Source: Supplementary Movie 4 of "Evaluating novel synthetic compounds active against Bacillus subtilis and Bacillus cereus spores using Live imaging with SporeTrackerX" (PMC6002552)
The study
The authors screen a library of synthetic compounds on spores of Bacillus subtilis and Bacillus cereus, then film individual spores with selected compounds and measure them with image analysis software called SporeTrackerX.

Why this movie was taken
It shows B. subtilis strain 168 spores with compound C4, a 2-thioxothiazolidin-4-one derivative, at the dose the authors call sub-inhibitory (5 µg/ml). A separate movie shows untreated spores. The spores were heat activated (70 °C, 30 min) and placed on rich agarose medium containing germinants at 37 °C. It is a single panel of phase contrast with a 100x oil objective; there is no fluorescent marker. Dormant spores look bright in phase contrast, and the authors use a bright-to-dark change to score germination. One frame is 1 min; the printed clock runs from 0 to 270 min. Sample preparation took 6.5 min before filming. Scale bar 5 µm.

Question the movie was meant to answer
What happens to individual spores, and to any cells that come from them, over 4.5 h in the presence of C4, and when?

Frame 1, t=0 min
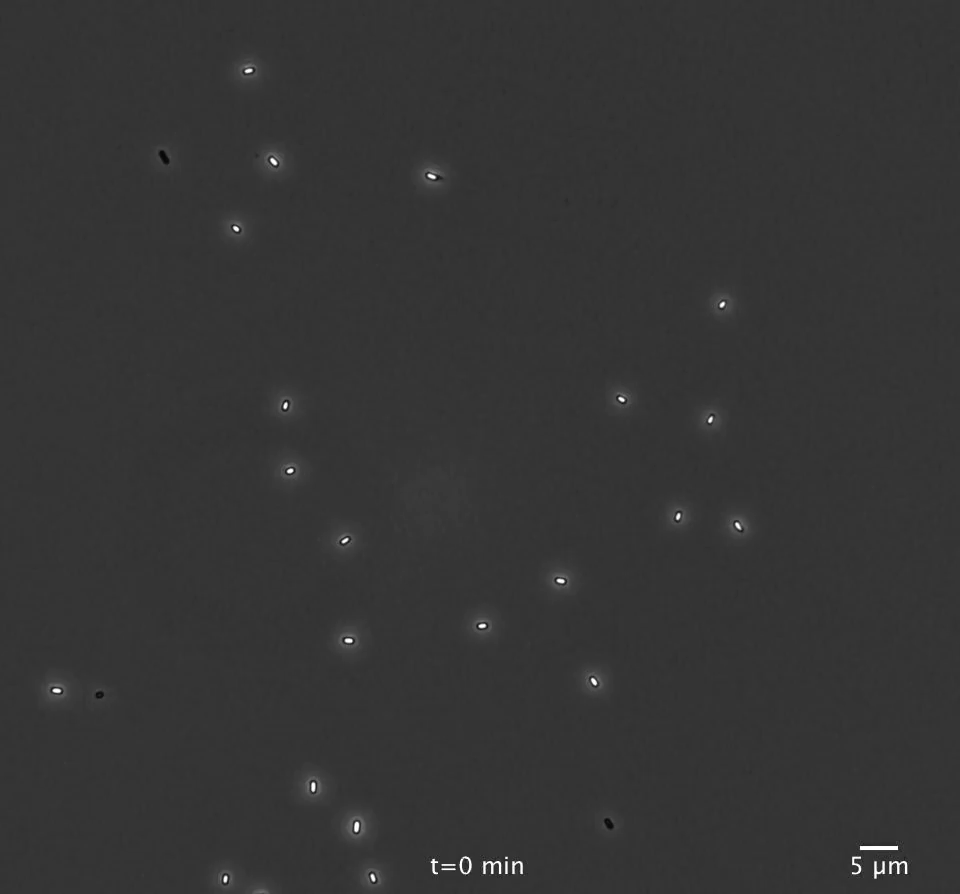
Each bright body is a dormant *B. subtilis* spore: a dehydrated core, packed with calcium-dipicolinic acid (CaDPA), inside an inner membrane, a peptidoglycan cortex and a protein coat. The dry core has a high refractive index, so it shines in phase contrast. In other work, nutrients bind germinant receptors in the inner membrane, CaDPA leaves through SpoVA channels, and lytic enzymes degrade the cortex. The core then takes up water, swells and turns phase dark. Metabolism and macromolecular synthesis follow, and the cell sheds its coat, elongates and divides.

Heat activation has primed these spores and the medium supplies germinants, so the test is which of these steps 5 µg/ml C4 delays or blocks. Germination needs little new synthesis, whereas outgrowth depends on it and on an energised membrane, so the two could differ in sensitivity.

At clock zero, about 6.5 min after preparation began, nearly all of the population is still dormant: some 21 separate, fully refractile spores, with no elongated cells. Three bodies are already dark. They may have germinated during preparation, or they may be dead spores that lost CaDPA earlier; only later growth would tell. With no untreated spores here, any effect of C4 must be judged against the separate control movie.

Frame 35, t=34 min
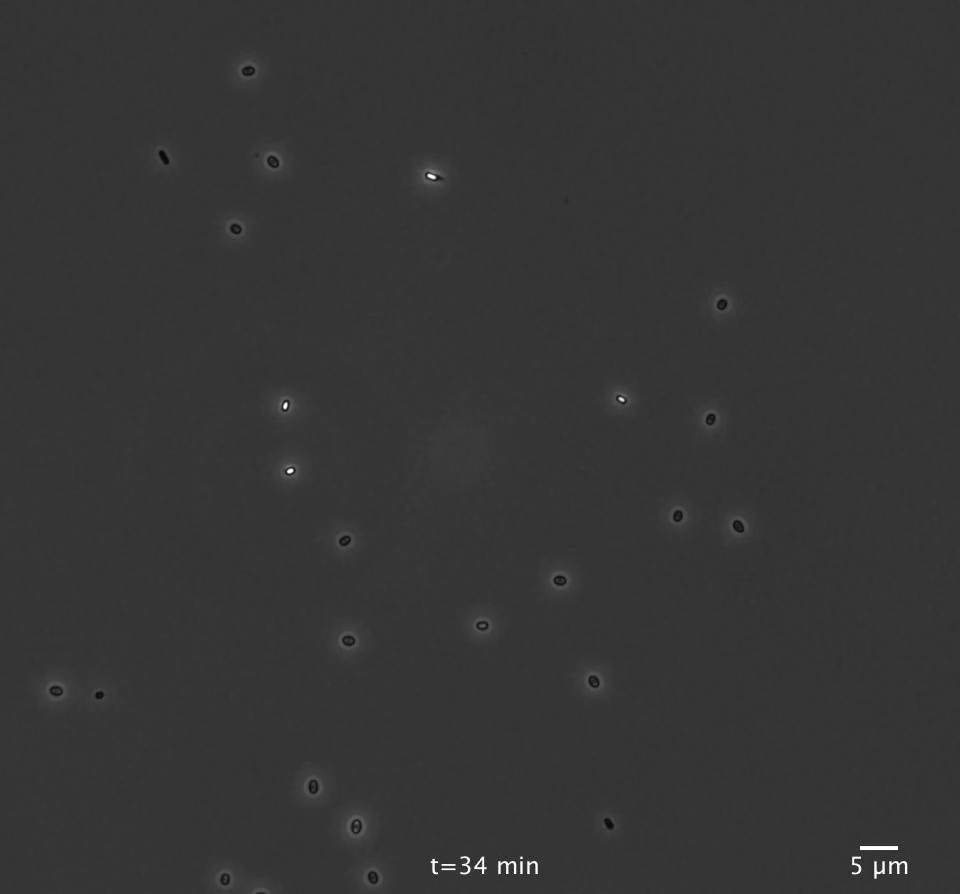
C4 at this dose leaves most spores able to germinate: 17 of the 21 have lost most or all of their refractility by 34 min, so their cores have presumably released CaDPA and taken up water. Most of the switching came early. Four had begun to darken by 6 min and about 13 by 17 min, then stragglers followed, the latest of them still between 28 and 34 min.

Each spore spends a variable lag fully bright, then drops within minutes, which suggests a commitment step followed by rapid CaDPA release. In other work, lag varies with germinant receptor number, probably the reason here too. The germinated bodies look broader, consistent with cortex breakdown and core swelling.

Four spores remain dormant, slow or superdormant. None of the germinated spores has elongated. The three bodies dark from the start remain narrow and denser than the newly germinated ones, so they are probably dead. Whether C4 slowed germination needs the control movie.

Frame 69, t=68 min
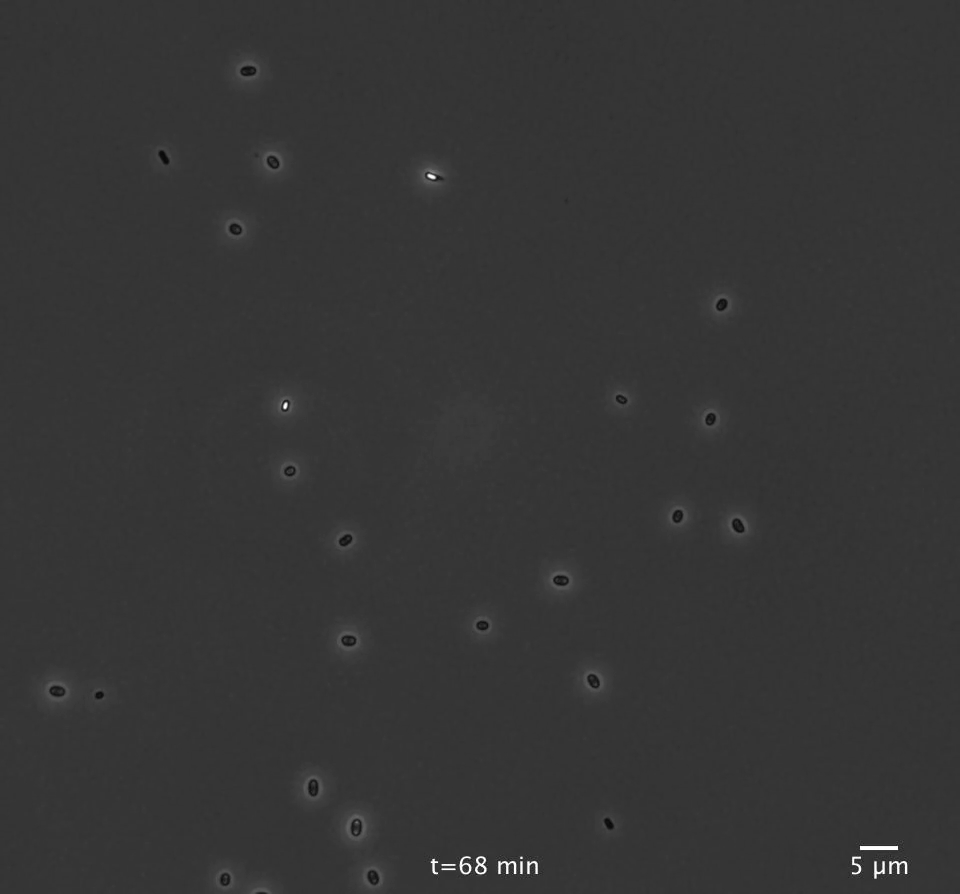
The population has moved from germination into the slow phase that follows it. Two of the four holdouts germinated: one lost its refractility between 34 and 40 min, while the other dimmed more gradually, still partly bright at 40 min and dark by 45 min. It stays small and narrow, perhaps because its core has swollen less. That makes 19 of 21 germinated, with no new events after 45 min; the last two bright spores are superdormant candidates.

Among the earlier germinators, core interiors keep darkening and several bodies have become slightly longer, most clearly by 62 to 68 min. This suggests continued hydration and the first outgrowth, which would require restored metabolism, protein synthesis and new wall growth. None has visibly emerged from its coat or divided, so C4 has not stopped these early steps, but a delay remains possible without the control.

The three bodies dark from the start have not changed, which strengthens the case that they are dead.

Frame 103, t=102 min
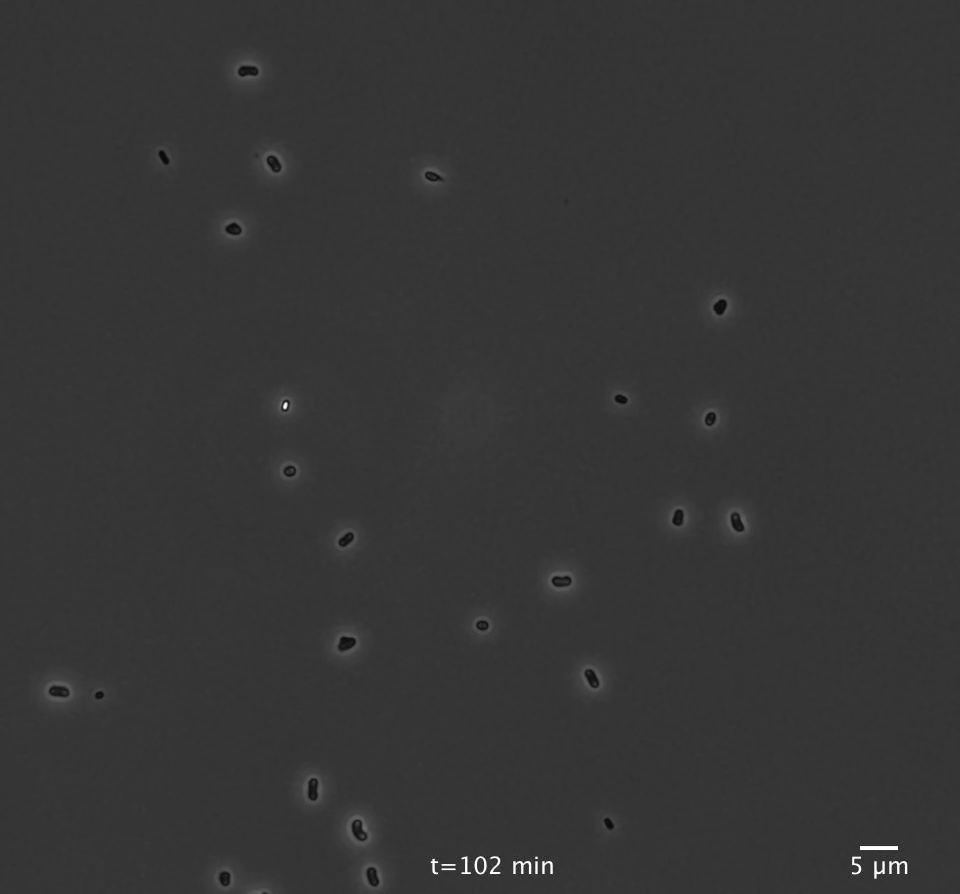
Most germinated spores are now in outgrowth: they are lengthening along the spore axis, and some appear to be pushing out of their coats. The most advanced have become short rods, several of them notched or bent from about 85 to 91 min. Others turned lopsided or angular between about 91 and 102 min, as if a swelling cell were escaping through one side of a split coat. The coat itself is not resolved, so emergence is an inference. Growth at this stage needs protein and wall synthesis, so 5 µg/ml C4 has not blocked these processes, though it may slow them.

Outgrowth is uneven: at least three germinated bodies remain small ovals, either delayed or arrested. No cell has divided.

One of the two holdouts, fully bright at 96 min, is dark by 102 min, making 20 of 21. Its long lag but abrupt drop shows that commitment was late while core release, once triggered, was still fast; it was very slow rather than unable to germinate. The three initially dark bodies remain inert.

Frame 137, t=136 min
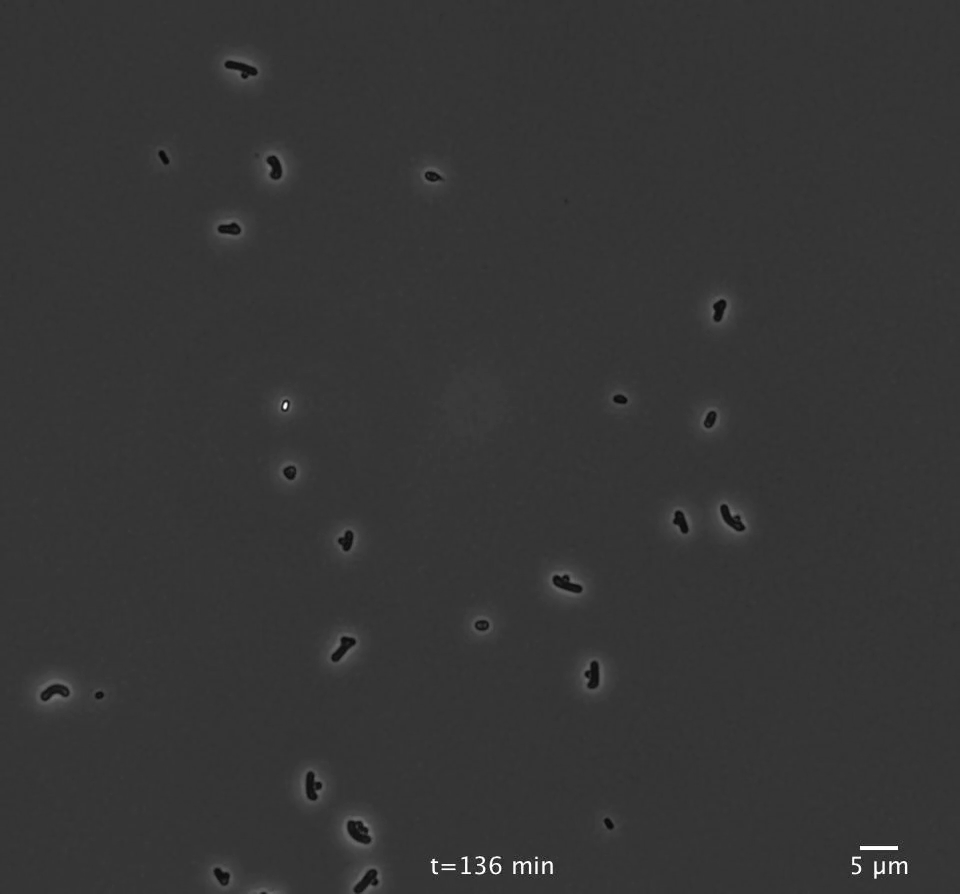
Most outgrowing cells are now breaking out of their coats and elongating as rods. The sequence repeats at different times: a cell bows, then a small dark knob appears on its concave side, and the rod straightens and lengthens. The knob is visible by 108-113 min in the earliest cells and only about 130 min in later ones. It is probably the split coat still clinging to the cell: the coat restrains one side, so the growing cell bows out through the opening until it slips free. A wall bulge caused by C4 is possible, but the knobs do not grow with the rods. About 13 cells carry one; two others are still strongly curved.

The longest rods have gone from about 3 to 4.5 µm, so wall synthesis continues in C4; none has clearly divided. Among the five laggards, one has become angular and another slightly longer, so these were delayed; three have barely changed. The last bright spore remains dormant.

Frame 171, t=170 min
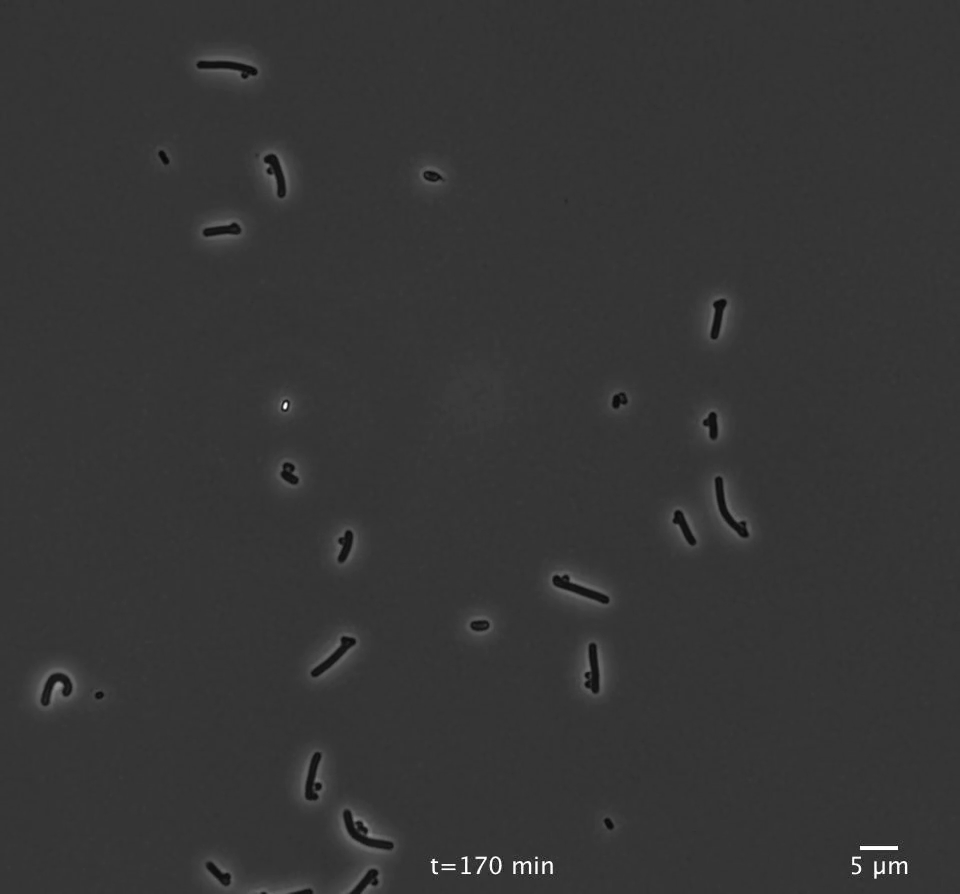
The outgrown cells are now in steady vegetative-type elongation, so 5 µg/ml C4 leaves wall synthesis and metabolism working. The longest rods have stretched from about 4.5-5 to 8.5-10 µm in 34 min, a length doubling time of roughly 35 min, at nearly constant width. The control movie is needed to say whether that is slow. No constriction is visible, though septa can form unseen in phase contrast and *B. subtilis* daughters often stay joined.

Each knob stays put and does not grow while the rod's free end advances away from it. This strengthens the shed-coat reading over a wall bulge: the coat probably holds one end while new wall is added along the cylinder. One cell has instead curled into a hook, probably because its coat still restrains it.

Among the five laggards, three have developed a lobe or knob, the earliest by about 141-147 min, and a fourth has lengthened modestly. The pointed oval remains stalled. The last bright spore and three inert bodies are unchanged.

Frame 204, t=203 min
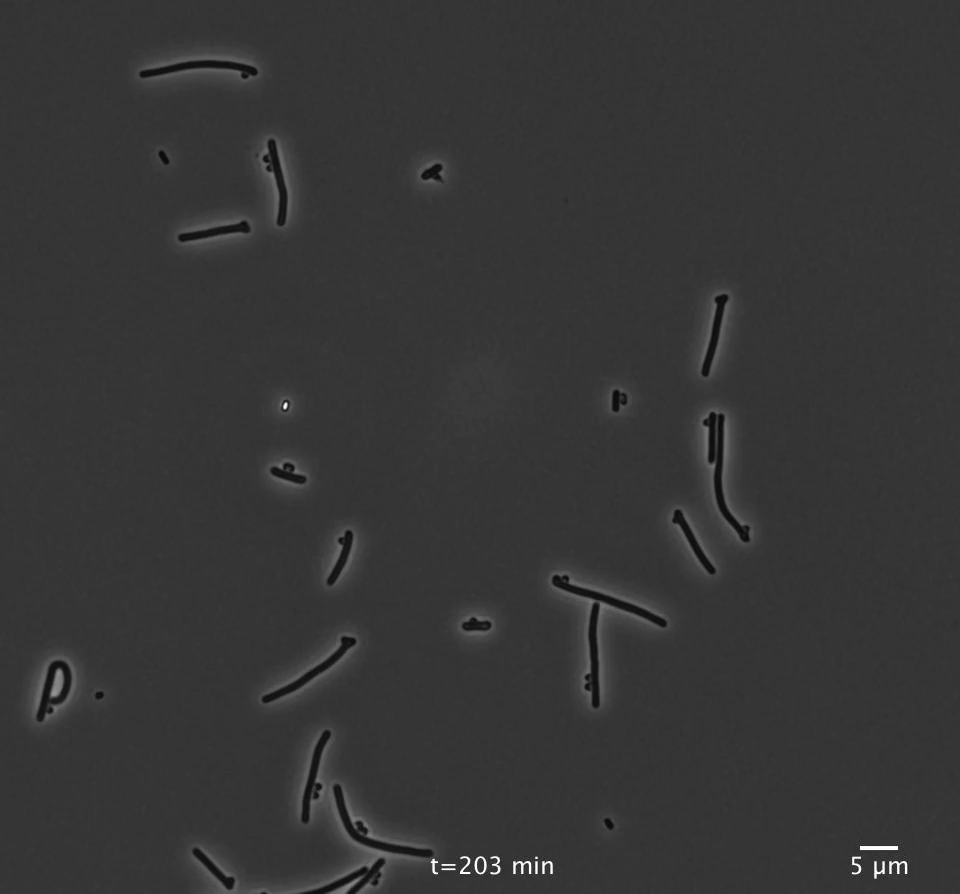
The emerged cells keep growing exponentially, at much the same rate as in the last interval. The longest have doubled from about 8.5-10 to 16-19 µm in 33 min, and most rods double in about 30-37 min. C4 therefore delays or slows growth at most, without progressive arrest so far. None has visibly separated. Gentle kinks along several rods may mark unseen septa in chains, but filamentation from impaired division cannot be excluded.

Knobs partway along several rods stay put while both ends advance, so the coat need not hold an end, as I suggested earlier. This fits wall insertion along the cylinder on either side. On one late cell the remnant looks like a pale-centred shell, strengthening the coat reading. The hooked cell has curled into a loop.

The pointed oval was delayed, not stalled: it became lobed after about 186 min and is a short rod beside a pointed remnant by 203 min. All 20 germinated spores are thus growing out. The last bright spore and three inert bodies remain unchanged.

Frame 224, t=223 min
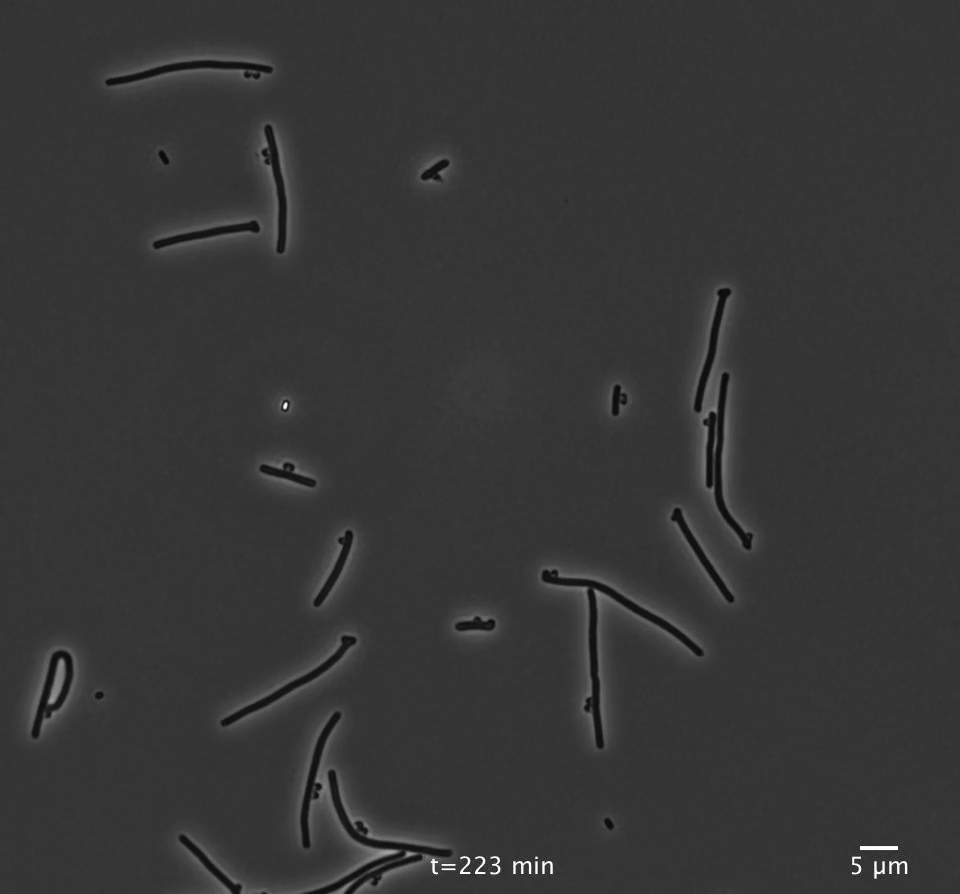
The emerged cells are still growing exponentially in C4, with no sign of arrest. Most rods lengthened about 1.4- to 1.5-fold in 20 min, a doubling time of roughly 34-46 min with the longest rods slowest, and these now reach 23-26 µm. The late starters also keep growing, one of them faster than the older rods and one more slowly.

No rod has visibly separated. Growth without separation suits chains held together by uncleaved septal wall, common in *B. subtilis*, but a C4 effect on division remains possible.

Growing rods now push on each other. Where one rod's tip abuts another's flank, the contacted rod has bowed there, while the pusher and its coat remnant slid backward about 3 µm. Remnants thus seem to ride on the cells rather than sit fixed in the agarose. The looped cell lengthens but stays closed, its tip still beside the coat.

The dormant spore and three inert bodies are unchanged.

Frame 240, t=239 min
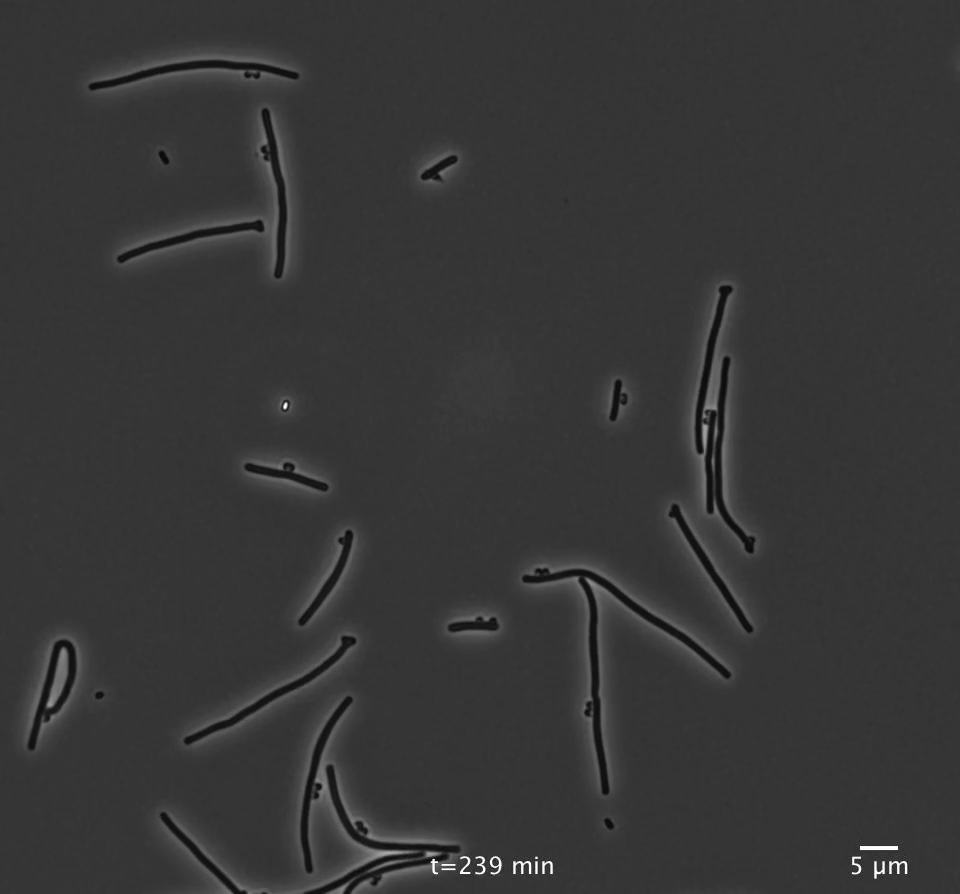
The emerged cells are still elongating in C4, but most of the older rods have begun to slow. Rods lengthened about 1.25- to 1.5-fold in 16 min (doubling time roughly 28-47 min, typically 42 min against 35 in the last interval), reaching about 30 µm. Late starters grow as fast as these or faster, so their delay was in getting started rather than in growth capacity, and the slowing is not shared by every cell on the slide. Two sharply bent rods lying against neighbours have slowed most, gaining only about 5-12%; mechanical confinement is a guess, and a cell-specific C4 effect is possible.

My statement that coat remnants ride on the cells needs narrowing. In one long, uncrowded rod and in the pusher, the remnant barely moved while the short segment beyond it about doubled and the long segment grew only about 12-17%. Growth spread along the cylinder would not do this, so the rods are probably slipping past loosely held coats. The pusher's tip has begun to buckle against the bowed rod.

No rod has separated, so chaining or filamentation remains unresolved. The dormant spore and inert bodies are unchanged.

